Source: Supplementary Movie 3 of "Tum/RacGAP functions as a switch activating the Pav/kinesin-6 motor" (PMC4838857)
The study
The authors purify full-length Drosophila Pav (a kinesin-6) and Tum (a RacGAP), the two components of the centralspindlin complex, from baculovirus-infected sf9 insect cells, and test in vitro how each component, alone or combined, behaves with microtubules.

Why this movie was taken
It is the 'add-back' version of a gliding assay. Separately purified Pav and Tum were mixed in equal molar amounts, incubated at 22 °C for 20 min and adsorbed onto a casein-treated glass coverslip; fluorescent microtubules were then added with 1 mM ATP in buffer containing 150 mM KCl. There are no cells in the field. The only visible signal (shown green) is fluorescent microtubules, which are polarity-marked: the brighter end is the minus end. The proteins on the glass are not visible. Single panel, widefield fluorescence, 21 frames; no clock or scale bar is visible in the frames supplied, and the frame interval is not stated.

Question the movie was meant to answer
How do microtubules behave over a surface coated with this protein mixture, and if any change position, which end is in front?

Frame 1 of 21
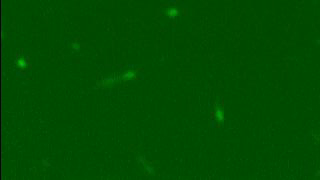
Centralspindlin normally works in dividing animal cells, where Pav (a kinesin-6) and Tum (a RacGAP) assemble, typically as a 2:2 complex, bundle antiparallel microtubules of the central spindle and help direct cytokinesis. Here the system is reduced to purified Pav and Tum, mixed after separate purification and held, unseen, on casein-treated glass. The test is whether this reconstituted mixture can hold microtubules and use ATP to move them in 150 mM KCl, a salt level that weakens purely electrostatic binding. Kinesin-6 motors are known from other work to walk toward plus ends. If Pav is anchored and stepping, it should therefore push each filament backwards, with its bright minus end in front.

At this moment a few sparse microtubules lie at or near the surface. The longest one shows its polarity clearly, with a compact bright minus-end segment and a dimmer stretch running to the plus end. Another has a bright segment with only a short faint extension, and several are bright spots whose plus-end segments are short or too dim to see, so their orientation is uncertain. The proteins have probably captured these filaments, but one frame cannot separate motor binding from nonspecific sticking, nor reveal any gliding.

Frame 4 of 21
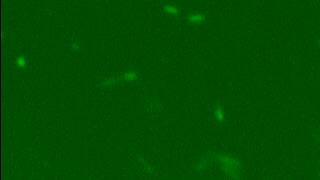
The coated surface is capturing microtubules from solution, but it is not yet clearly moving those it holds. A microtubule absent at the start has joined the filament near the upper edge; it came into sharp focus within one frame and then kept its position, as expected for landing and binding. Near the lower edge another microtubule is arriving: its dim arm is already fairly well defined, while its brighter part is spread into a broad fan. That is what a filament held at one place would show while the rest still swings in solution, so it says nothing about motor activity.

The long polarity-marked microtubule shifts only slightly, with no sustained advance of its bright minus end, and the shorter filament with a faint extension stays in place. The filament at the upper edge drifts a little and tilts, which could be early motor-driven movement or pivoting about a few attachments. Gliding by Pav may be too slow to resolve over so few frames, or Pav and Tum may be tethering without stepping. Capture in 150 mM KCl suggests fairly firm binding, though nonspecific sticking remains possible.

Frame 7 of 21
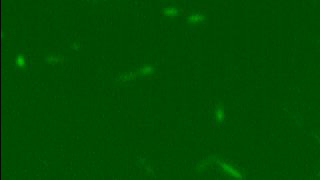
Pav and Tum on the glass now appear to be moving a microtubule. The long polarity-marked filament advances by almost half its length, roughly along its own axis, with its bright minus end in front and the dim plus-end segment following. That is the polarity expected if anchored Pav steps toward the plus end. Its progress is uneven, slow mid-interval and then faster, perhaps because few motors engage at once or some attachments resist. Flow is unlikely, since its neighbours hold position, though one filament still needs to keep this course.

The bent microtubule near the lower edge has settled: its bright segment sharpens within one frame and then stays put, while its dim arm keeps its place. Both parts are now held on the surface, at a marked angle to each other, without transport. The upper-edge filament only pivots slightly, suggesting binding without productive transport. A faint newcomer beside the left-hand spot may be landing.

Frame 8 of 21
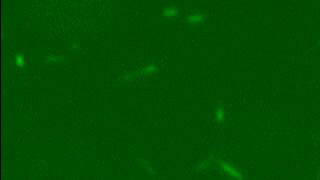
The Pav and Tum surface keeps moving the long polarity-marked microtubule. In this single frame step its bright minus end advances by roughly a tenth of the filament's length, with the dim plus-end segment following on the same line. Holding its course makes diffusion less likely. It fits anchored Pav stepping toward the plus end and pushing the filament backwards, although the step is small and this is still only one filament.

Its neighbours again stay essentially in place, including the two near the upper edge and the bent one, which argues against flow. What holds them is not visible. One candidate is Pav without a working Tum partner: in the study's companion movie of Pav alone, microtubules bind but show essentially no gliding. Badly oriented motors or nonspecific contacts are equally possible. The faint newcomer beside the left-hand spot keeps its position and looks slightly sharper, which supports landing, but it shows no gliding yet.

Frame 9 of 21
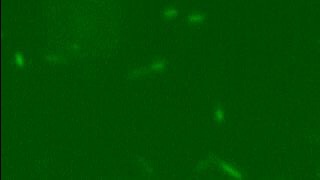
The Pav and Tum surface is still transporting the long microtubule, with a larger step than in the previous interval. The bright minus end advances by about a fifth of the filament's length, and the dim plus-end segment is drawn up behind it by a similar amount, close to the filament's own axis. Because both ends shift together, this is sliding of the whole polymer rather than growth at one end. A third stretch of minus-end-leading travel strengthens the case for anchored Pav stepping toward the plus end. The uneven pace probably reflects a changing number of engaged motors or resisting tethers, which cannot be seen here.

The other microtubules keep their places, so transport remains confined to this one filament. The newcomer beside the left-hand spot is a little broader and fainter but lies in the same place for a third frame, which still favours landing; a haze of out-of-focus material nearby makes its small change in brightness uninformative.

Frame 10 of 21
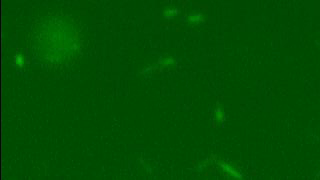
Surface-held motor keeps driving the long microtubule, at about the pace of the previous step or slightly faster. Its bright minus end advances by roughly a quarter of the filament's length and the dim plus-end segment follows, so the whole polymer is again sliding, minus end first. Two similar, consecutive steps suggest a steadier run than the earlier stop-start travel, probably with enough Pav engaged to overcome resisting tethers, although motor number is not visible.

The two upper microtubules, the bent one and the isolated spot hold their places, so flow still cannot explain the movement. Near the left-hand spot, a broad round glow replaces the wider, fainter haze of the last frame. It is probably a microtubule or fluorescent aggregate in solution, out of focus and perhaps sinking toward the glass; it has not visibly bound. It obscures the faint newcomer, so that filament's fate cannot be judged here.

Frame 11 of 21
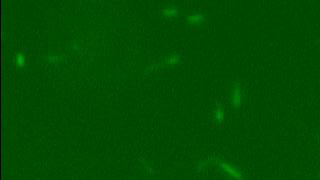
The Pav and Tum surface appears to capture another microtubule while still driving the long one. A filament absent one frame ago now lies beside the isolated spot, elongated and fairly well focused, as expected if it has just arrived from solution; it must hold its place before binding is secure. Its brighter part lies toward the end nearer the spot and a dim taper toward the other, which tentatively marks the nearer end as the minus end.

The long microtubule advances by only about a seventh of its length, roughly half the previous step, with its bright minus end still leading and the dim plus-end segment following. The slowing may mean fewer engaged motors or more resistance. The direction continues to fit anchored Pav stepping toward the plus end, while the other settled filaments stay put.

The round glow has spread into a wide, faint haze, as expected if the object moved farther from focus in solution rather than binding. The faint newcomer beside the left-hand spot is clear again in its old place, so it probably did bind, but without detectable gliding.

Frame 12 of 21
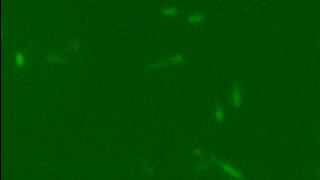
The Pav and Tum surface keeps gliding the long microtubule. Its bright minus end leads by about another seventh of the filament's length, and the dim plus-end segment follows on nearly the same line. Over the last two frames the pace has settled at about half that of the fastest step, a change larger than the jitter of the bound neighbours. Perhaps fewer motors are pushing or tethers resist more; neither is visible.

The microtubule that arrived beside the isolated spot keeps its position and orientation, which supports surface binding, but it is not yet gliding. The other settled filaments also stay put, so flow remains an unlikely cause of the transport.

Next to the dim arm of the bent microtubule, a compact new spot appears while the arm itself keeps its arc and brightness. This is probably a short or tilted microtubule arriving from solution, rather than a movement of the bent filament, but it must hold its place to count as captured.

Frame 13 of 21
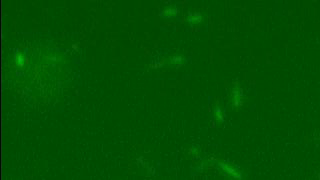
The long microtubule has stopped advancing for this step, after several consecutive frames of gliding. Its bright minus end gains no ground, and the dim plus-end segment stays where it was, within the slight shift shared by its neighbours. The bright leading segment has instead swung a little, so it now makes a shallow bend with the trailing part. In gliding assays, a leading tip not yet held by the next motor fluctuates thermally before capture sets its new direction; that may be happening here, while too few Pav motors engage or a tether resists. One frame cannot distinguish a brief pause from a lasting stall.

The compact spot near the bent microtubule persists after a small shift, so a separate short microtubule has probably landed and is settling, while the dim arm remains in its arc. The filament beside the isolated spot also stays bound without clear gliding. A diffuse glow near the left-hand spot is probably fluorescent material out of focus in solution, not a binding event.

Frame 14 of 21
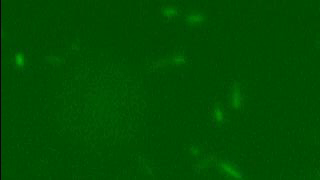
The long microtubule is still nearly stalled, though it may be starting to creep again. Its bright minus end gains at most about a twentieth of the filament's length, far less than in the gliding run and barely above the jitter of its neighbours, while the dim plus-end segment is too faint to show a matching shift. The shallow bend persists, so the front has neither sprung back nor swung further. Probably too few Pav motors are pushing against a tether, or the tip has been recaptured on a slightly new heading; the next frames must show whether gliding resumes.

The other bound microtubules hold their places. The one beside the isolated spot may have edged along its own axis, toward its brighter end, by a little under a tenth of its length over two frames, still too little to call gliding. The diffuse glow has left the left-hand spot, and a broader, fainter haze now lies between it and the long microtubule, as expected for out-of-focus material drifting in solution. The faint newcomer remains where it was, which supports binding.

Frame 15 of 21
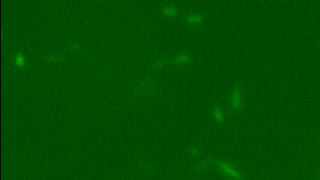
The long microtubule appears to be gliding again after its two-frame stall. Its bright minus end advances by roughly a tenth of the filament's length, more than the jitter of its neighbours, and the dim plus-end segment seems to be drawn up behind it, though its faint tip makes that less certain. The stall therefore looks like a pause rather than permanent arrest. Perhaps a resisting tether let go or more surface-held Pav re-engaged; neither can be seen. Resuming with the minus end still in front fits plus-end-directed stepping, but the step is smaller than most in the earlier run and needs the next frames to confirm it.

The filament beside the isolated spot has now crept by about an eighth of its length since frame 12, both ends together and brighter part in front, while the spot stays fixed. This may be the slow start of motor-driven movement. The other bound microtubules remain in place, so bulk flow still does not explain either advance. The broad haze has faded, leaving a smaller glow nearer the trailing end of the long filament, probably out-of-focus material in solution rather than a new binding event.

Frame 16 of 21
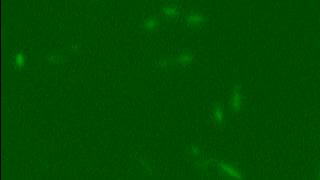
The long microtubule keeps gliding, so its stall was a pause. Its bright minus end gains about another tenth of the filament's length and the dim plus-end segment appears to follow by a similar amount, while most settled filaments barely shift. Two successive advances, both minus end first, fit surface-held Pav stepping toward the plus end again. The pace is still slower than in the best part of the earlier run, perhaps because fewer motors engage or some tethers still resist.

The filament beside the isolated spot continues its slow creep, now by nearly a fifth of its length since frame 12. Its steady direction along its own axis favours weak motor drive over thermal jitter.

A further event is a probable new arrival: a compact, rounded fluorescent object now lies beside the two upper microtubules, where nothing was visible one frame ago. It is probably a short or tilted microtubule reaching the surface from solution. Its soft outline hides any polarity, and it must hold its place to count as captured. The glow near the long filament's trailing end has vanished, supporting material passing through solution rather than binding.

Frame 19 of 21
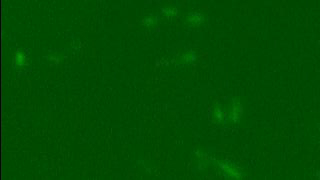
A second microtubule now glides clearly on the Pav and Tum surface. The filament that landed beside the isolated spot, creeping until frame 17, speeds up in frame 18 and takes a larger step in frame 19, sliding along its own axis by roughly half its length over the interval. Its brighter part leads and the dim stretch follows, which suggests minus-end-first travel driven by Pav, though this short, blurred filament shows its polarity less well than the long one. The isolated spot next to it does not move, so flow is unlikely. The gradual onset suggests that capture comes before full transport, perhaps while more motors engage or a tether lets go.

The long microtubule has slowed again: its bright minus end gains only about a tenth of the filament's length over three frames, mostly in the first, and its faint tail shows no clear advance. The rounded newcomer near the upper microtubules persists with a small shift, supporting capture, but not yet gliding.

Near the bent microtubule, the compact spot shifts toward the dim arm in frame 19 and the two blur into one diffuse patch, while the bright segment holds still. The short microtubule or the arm has probably swung on a loose attachment; defocus prevents deciding which.

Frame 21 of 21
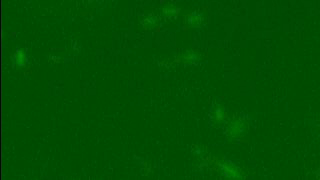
The Pav and Tum surface keeps transporting the second microtubule to the end of the movie. This short filament slides on along nearly the same course, by roughly a third of its length in each of two successive frames, while the isolated spot beside it stays put. Such sustained travel in one direction favours motor-driven gliding over diffusion. In the first step its brighter part still lies ahead, consistent with the minus end leading, but by the last frame it is broad and rounded and shows no polarity. Some general defocus contributes, yet it blurs more than its neighbour, so it may also be tilting or partly lifting off the glass.

The long microtubule has practically stalled, its bright minus end moving by only about a twentieth of the filament's length in two frames. The newcomer near the upper edge holds its place, strengthening the case for capture. The mixture thus binds many filaments but moves few; the long one gives the clearest evidence for minus-end-first gliding, as expected if anchored Pav steps toward plus ends.

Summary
Purified Pav and Tum, unseen on the glass, capture microtubules from solution in 150 mM KCl and move a minority of them. The frame interval is unknown, so times are frame numbers. The long polarity-marked microtubule barely shifts at first, advances between frames 4 and 7, and glides at a varying pace through frame 12, fastest in frames 9–10 and at about half that pace in 11–12. It pauses around frames 13–14, resumes slowly in 15–17 and has nearly stalled by 21. It travels a little over one and a half filament lengths in all, bright minus end in front. A second microtubule appears beside the isolated spot in frame 11, creeps by about a fifth of its length from frames 13 to 17, then glides clearly from frame 18 to the end, covering slightly more than its own length. Most other filaments remain bound with little more than small pivots, so flow cannot explain the transport. The simplest reading is that anchored Pav, working with Tum, uses ATP to step toward plus ends and pushes filaments backwards. What holds the rest is a guess: Pav lacking an active Tum partner, badly oriented motors or nonspecific contacts.

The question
Microtubules bind this surface, most stay nearly stationary, and two clearly glide. The long one moves with its bright minus end in front, best seen in frames 7–12 and again in 15–16, as expected for a plus-end-directed motor fixed to the glass. The second glider probably does the same: its brighter part leads through frame 20, but its polarity is blurred by the end. On its own this movie cannot say what Tum adds. The companion movies help: with Pav alone, plain or antibody-lifted, microtubules bind but show almost no sustained gliding, whereas several glide on centralspindlin and on Pav mixed with the Tum 1–65 fragment. Adding Tum back therefore appears to restore some of Pav's ability to move microtubules. This differs from a truncated worm kinesin-6, which glided microtubules without its partner and was slowed by it [PMC4395295]. The movie does not show that a complex re-formed, or that motion needs ATP; those need binding and no-ATP controls, and speed needs a time scale.

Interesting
First, gliding is intermittent: the long microtubule pauses with a slight bend, resumes, then slows. Motors with Tum may be pulling against Pav that holds without stepping, since Pav alone binds microtubules without moving them in the companion movie. I am confident of the pause, not the cause. Varying Pav:Tum ratio, surface density and salt while scoring pauses would test it.

Second, the late-arriving microtubule starts gradually: still at first, then a slow creep, then full gliding. Motors may engage one by one, or a tether may stretch and give way. The creep is steady in direction but comes from one example; measuring landing-to-gliding delays against protein density and ATP would help.

Third, the filament near the lower edge keeps a marked bend between its bright segment and dim arm from frame 5 to 18; in frame 19 the arm blurs into the compact spot beside it. Microtubules are stiff, so it may be pinned under strain, or be two filaments meeting, perhaps crosslinked by centralspindlin. I cannot choose; two-colour microtubules and labelled Pav or Tum could.

Fourth, the left-hand spot nearly doubles in length over the movie by extending at one end while the other stays almost fixed. It does not glide. It may be a microtubule attached by one end that gradually lies down on the coated glass, though slight defocus contributes.

